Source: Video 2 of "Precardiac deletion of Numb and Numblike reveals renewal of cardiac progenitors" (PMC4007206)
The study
The authors use mouse genetics, embryonic stem cells and organ culture to ask how heart progenitor cells are controlled in number and fate, what Numb and Numblike do in them, and what part the second pharyngeal arch (PA2) plays.

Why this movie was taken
PA2s were dissected from mouse embryos at about E9.0, after a 2 h EdU label (not visible here), and cultured in 3D Matrigel to follow their cells live. Red is RFP from the Ai9 Cre reporter, which permanently marks cells that once expressed Mesp1 and their descendants (Mesp1Cre; Ai9; exact genotype not restated for this movie). It is a lineage mark and does not report cell type or activity. Grey appears to be transmitted light. Single panel: a higher magnification of a boxed area of Video 1, at the edge of the explant. No Numb or Numblike deletion is mentioned. No clock or scale bar is printed; culture day, frame interval and playback speed are not stated. About half of the 649 frames are repeats.

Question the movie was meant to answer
How do the RFP-marked cells at the edge of the cultured arch look and behave over the recording?

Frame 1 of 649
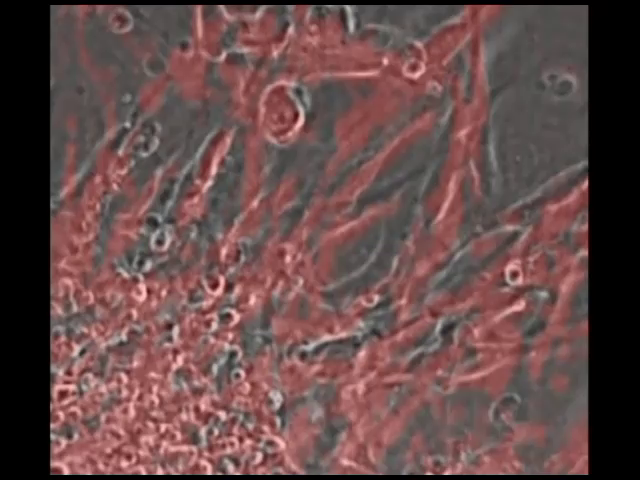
The second pharyngeal arch explant has already spread into its surroundings, with a crowded tissue mass giving way to a fringe of elongated cells. In the embryo, the arch has a mesodermal core surrounded by neural crest mesenchyme and enclosed by ectoderm and endoderm. Mesp1-lineage mesoderm contributes heart progenitors, head muscle precursors and endothelium, so RFP marks ancestry and cannot tell these fates apart. From other work, second heart field progenitors stay proliferative while arch and pharyngeal signals restrain differentiation, then join the outflow tract and become contractile muscle. Culturing the arch without the heart tests what these cells do when left in their own niche.

Here, RFP-marked cells make up much of the packed mass and most of the fringe. Many are spindle-shaped, lie roughly parallel and point outward, as expected of cells that have spread along matrix or along each other. They touch and overlap, probably enough to transmit force between neighbours. Cell-like outlines without RFP suggest non-Mesp1 cells, perhaps neural crest, or cells that escaped recombination. A few round, bright-edged bodies could be dividing, poorly attached or dying cells. One frame cannot separate these, nor show whether the spindle cells crawl, pull or beat; elongation alone does not make them cardiomyocytes.

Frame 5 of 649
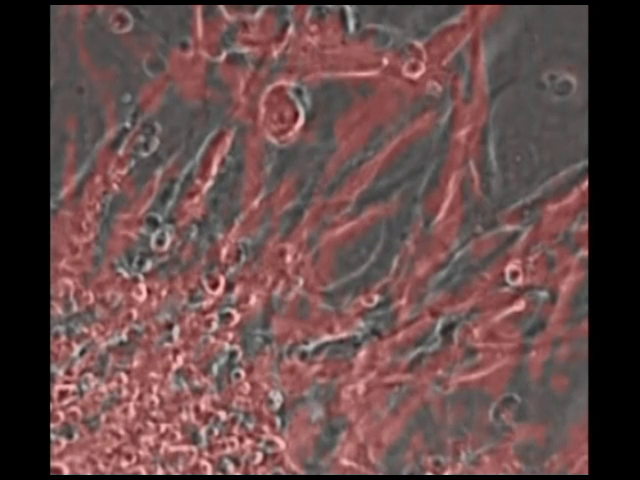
The RFP-marked fringe is already pulling inward on itself. Between frames 1 and 5 the spindle processes next to the large rounded cell move toward the outer strand, and the outer strand moves toward them. The gap between these two sides closes by rather less than 1%, too little to see by eye from one frame to the next but well above image variation. The large rounded cell and the thin curved border stay still, so this is not a shift of the whole field or of focus.

Two sides approaching each other is what shortening of the cells between them would produce. Crawling would more likely carry cells one way, and usually takes minutes to show. The spindle cells keep their ends and contacts while they are drawn in, probably because adhesion to matrix and to each other lets them strain without slipping. Actomyosin tightening in mesenchyme and a sarcomere-driven twitch both remain possible; release will help tell them apart.

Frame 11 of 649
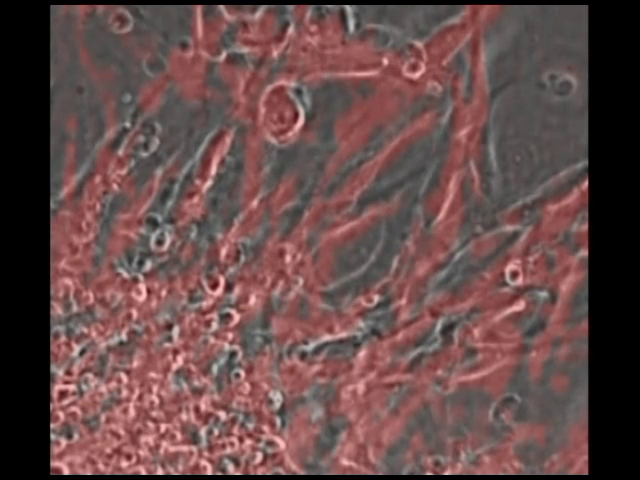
The fringe now lets go. The inward pull seen a moment ago is at its greatest at frame 5, about two thirds of it is gone by frame 7, and by frame 11 the spindle processes and the outer strand have almost returned to their separate resting places. The rounded cell between the processes and the outer fringe stays put throughout, without dividing or blebbing.

Shortening followed at once by near-complete release is a twitch-like cycle, and it fits a beating cell better than crawling or sustained mesenchymal tension, which would leave cells displaced or held. In muscle, force falls as calcium is cleared and the stretched cells and matrix spring back; here only the displacement is seen, so the calcium step is inferred. One cycle cannot show rhythm, nor whether the RFP-marked cells themselves shorten or are carried by cells above or below the focal plane.

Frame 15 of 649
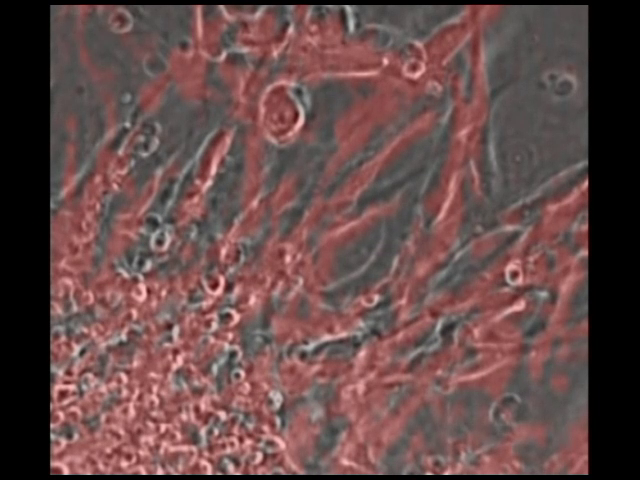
The fringe is now in a true resting phase. From frame 11 to 15 the spindle processes, the outer strand and the edge of the packed mass settle by their last small amount and then hold, with no renewed pull.

A pause after a complete release suits cells that contract in separate twitches rather than holding steady tension. It is also the arrangement from which a pull can be judged: the spindle cells are back at full length with the same contacts, so the preceding shortening left no lasting deformation that I can measure. The tissue between the two sides, including its adhesions and the Matrigel, therefore probably behaved elastically over that twitch. RFP does not say whether the quiet cells are muscle between beats or non-contractile progenitors, because it persists through either fate.

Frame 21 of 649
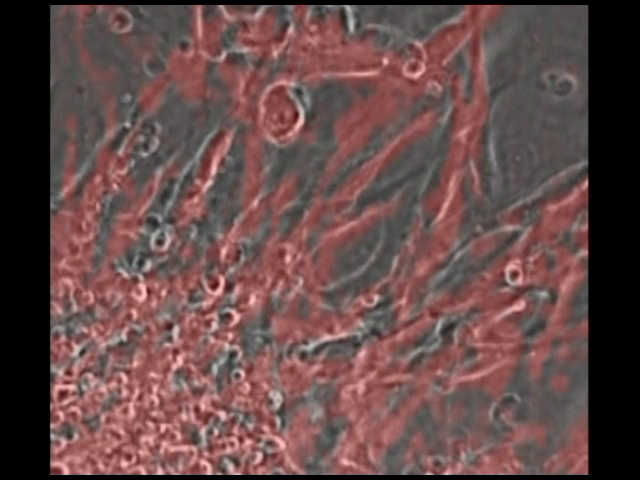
A second pull is starting. From about frame 17 the spindle processes next to the large rounded cell and the outer strand again begin to close on each other, slowly at first, and by frame 21 they have covered about 40% of the distance reached in the first pull. The large rounded cell does not follow, and the thin curved border hardly changes, so the strain runs along particular cells and not through the whole fringe.

Returning to the same movement after a rest points to repeated, self-started contraction, most simply beating. The slow start could be the early part of shortening in weakly contractile cells, or slack in the cell-matrix network being taken up before both sides move. A thin border lying nearby but staying in place probably belongs to a cell that is not attached along the line of force. The transmitted-light borders carry this evidence; RFP reports ancestry and not activity.

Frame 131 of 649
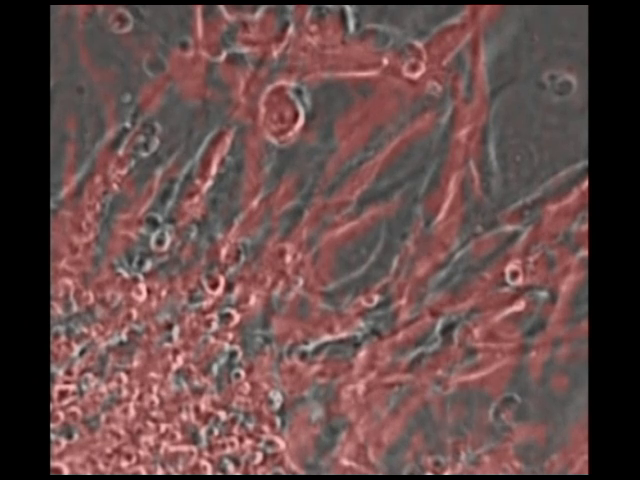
The fringe beats rhythmically across this interval. Six pulls come and go, about one every 20.6 frames, each closing the gap between the inner spindle processes and the outer strand by about 1% and then releasing. Frame 131 catches the tissue early in a release, with roughly a third of the pull still present, which is why it looks so like the resting state.

The cells take up the same places after every beat, with no outgrowth, division or loss of contacts, so any real time that passed was short for crawling. Repeated shortening with full return is what cardiomyocytes do when sarcomeres shorten and elastic cells and matrix restore length. The displacement is small, probably because a few contractile cells work against Matrigel and quiet neighbours. The unmoved large rounded cell excludes a whole-field focus change as the cause, but not contractile cells lying out of focus.

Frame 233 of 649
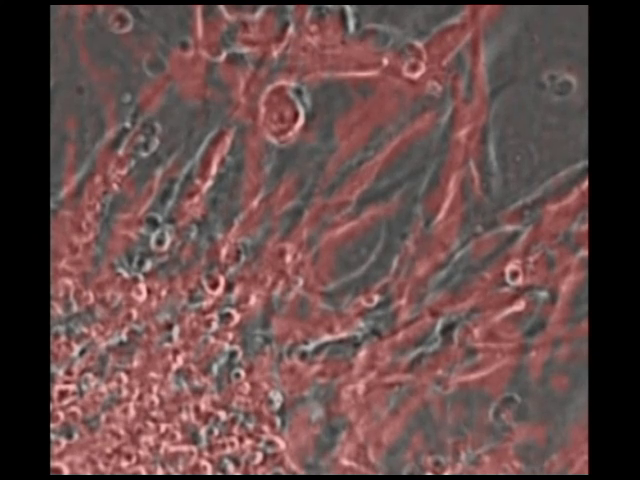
The fringe makes five more beats of the same size, and its movement now shows where the pull lies. Cells on both sides are drawn toward a spot in the middle of the RFP-marked fringe, between the spindle processes near the large rounded cell and the outer strand. The edge of the packed mass is itself pulled outward, about half as far, and the movement fades to almost nothing deeper in the mass. Frame 233 again falls in the release, with about 40% of the pull left.

This pattern argues against my simplest passive alternative, that the mass tugs the fringe, because the mass edge follows the fringe and moves toward it. The shortening cells are therefore probably in the fringe, within or just above or below the RFP-marked spindle cells where the two sides meet. Adhesion and stiff matrix would explain why the strain dies away over a few cell widths. Contractile force, and the cell producing it, are still inferred from displacement.

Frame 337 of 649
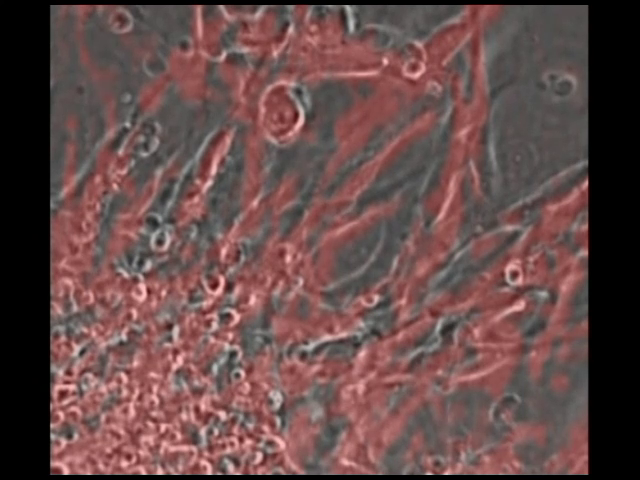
Five further beats pass, and the same cells take part each time. The inner spindle processes, the spindle cells farther along the fringe on their other side, the mass edge and the inner border of the outer strand all move in each beat, in nearly the same phase. The large rounded cell and the thin curved border do not. The outer strand is thus part of the beating region and not a still boundary to it.

Movement in step over several cell widths could come from one contracting group that drags its attached neighbours, or from several muscle cells coupled through gap junctions; displacement alone cannot separate them. With the heart left behind, any rhythm would have to start inside the explant. In mouse embryos, calcium oscillations arise spontaneously in single cells of the forming heart before beating, and later spread as coordinated transients with the first contractions (PMC5059139). A similar start is possible here, though no calcium was imaged.

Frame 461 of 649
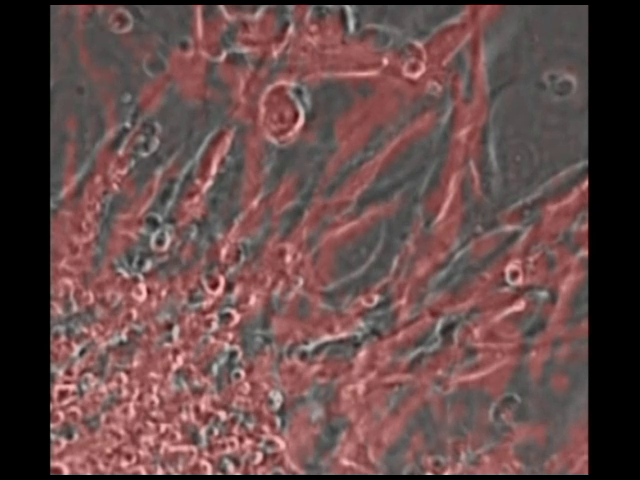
The fringe goes through six more cycles, and they now repeat what was shown before: each frame matches the one 330 frames earlier, including small details of timing. The recording is therefore being replayed, and the real observation may be very short, possibly little more than one beat. The biology that survives is the shape of a beat: the two sides of the fringe close together by about 1%, release, and return to the same resting places.

Within a cycle the pull builds over roughly eight frames, most of the release comes in about two, and a slower tail follows. Cardiac muscle usually shortens faster than it relaxes, so the sudden release could be a join in the repeated clip and should not be read as calcium clearance. Replay also removes regularity as evidence: I cannot use an even rhythm to favour cardiac over head muscle. Nor can these cycles show that beating is sustained or that migration is absent.

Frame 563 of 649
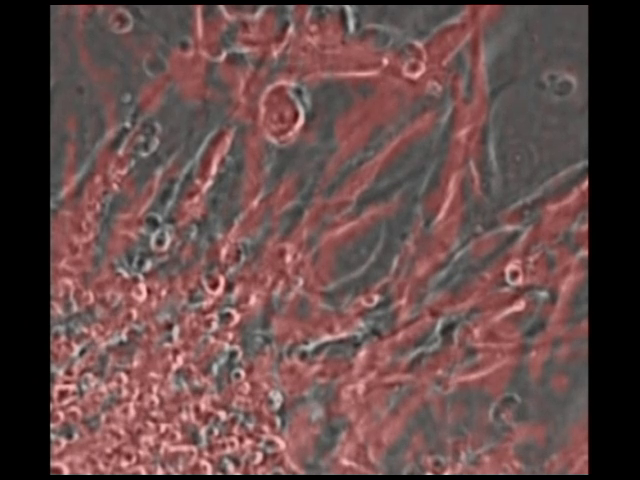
Five more cycles show the same division within the Mesp1-lineage fringe. The moving territory spans the middle of the fringe, from the spindle cells on the near side of the large rounded cell to the outer strand, and weakens along that strand toward its free end. RFP-marked cells at the far side of the explant edge, and those around the thin curved border, hardly move although some lie within a few cell widths of the beating ones.

Shared Mesp1 ancestry therefore does not mean shared mechanical behaviour. The quiet cells may lack organised sarcomeres, may not be coupled to the beating group, or may be held too firmly by matrix; undifferentiated progenitors, endothelium and head muscle precursors would all be quiet and RFP-marked. The moving cells need not all be muscle either, since those at the margins are probably carried by their attachments. As this stretch is replayed, the pattern's constancy says nothing about its stability.

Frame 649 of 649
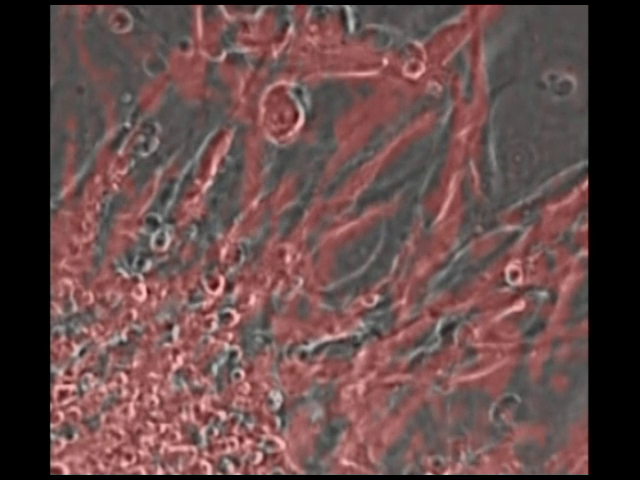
The fringe ends as it began, with four more cycles and the last frame caught late in a release, about a fifth of the pull remaining. In each of them the inner spindle processes and the outer strand close together and part again; I see no division, detachment or lasting displacement. The two sides move nearly together, so no wave passing from cell to cell can be followed at this sampling.

Local beating is the best reading: some Mesp1 descendants in the arch probably assembled working sarcomeres and began to contract without the heart, while neighbours of the same lineage stayed quiet and were stretched or left alone. The inward convergence makes simple tugging from the packed mass unlikely, but cells out of focus could still supply the force. RFP shows ancestry only. Troponin or sarcomere staining of these same cells, with calcium imaging, would separate cardiomyocytes from head muscle and from passively pulled mesenchyme.

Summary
The cultured arch has a packed mass and a fringe of elongated, anchored cells, many of them RFP-marked Mesp1 descendants. The fringe twitches throughout. Inner spindle processes next to the large rounded cell and an outer strand are drawn toward each other by about 1% of the distance between them, then return. This happens 32 times, about every 20.6 frames, starting in the first five frames. Frames 11 to 15 are the resting phase, frame 21 the start of the next pull, and the later frames shown mostly fall in a release, which hides the motion.

The movement converges in the middle of the fringe. The edge of the mass is pulled outward toward it, while deep mass, the large rounded cell and a thin curved border stay almost still. Local contraction of fringe cells, most likely beating, explains this best. In the early mouse heart, spontaneous calcium oscillations precede beating, and calcium transients accompany the first contractions (PMC5059139); here calcium was not imaged.

The movie repeats itself exactly after 330 frames, and the individual beats are so alike that a clip of about one beat may have been replayed. Real time is unknown.

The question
RFP-marked edge cells are mostly spindle-shaped, roughly parallel and outward-pointing, and they touch their neighbours. A group of them in the mid-fringe moves in a small, reversible, beat-like way, nearly in step, while others do not. I saw no crawling, division or detachment.

The movie does not show that these cells are cardiomyocytes. RFP reports ancestry, and cells out of focus could supply the force. A companion video of a flat arch culture is captioned as beating cardiomyocytes from RFP-marked Mesp1 progeny, which makes that identity plausible here. Beat rate, regularity, sustained rhythm and lack of migration cannot be judged from replayed frames without a clock. The companion video of the whole explant does show its fringe spreading outward in culture.

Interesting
1. *The pull starts in the fringe.* Both sides move toward a mid-fringe centre, and the mass edge follows outward. This suggests that spread cells, and not the packed core, contract. Moderate to high confidence in the pattern, moderate in the cause. Test with calcium imaging and focal stacks, then troponin staining of the same cells; cutting between fringe and mass should leave the beat intact.

2. *Related cells behave differently.* RFP-marked cells at the far side of the edge stay still near beating ones of the same lineage. They may differ in sarcomere assembly, coupling or anchorage. High confidence in the difference, low in the cause. Test with sarcomere and connexin staining matched to a displacement map.

3. *Cells without RFP in the fringe.* Some elongated outlines appear unmarked. In mouse arches, neural crest cells enter the mesodermal core (PMC2634972), so crest could anchor or signal to Mesp1-derived cells. Low confidence, since weak RFP or incomplete recombination would look alike. Test with a neural crest lineage marker, then remove those cells and measure beating and differentiation.

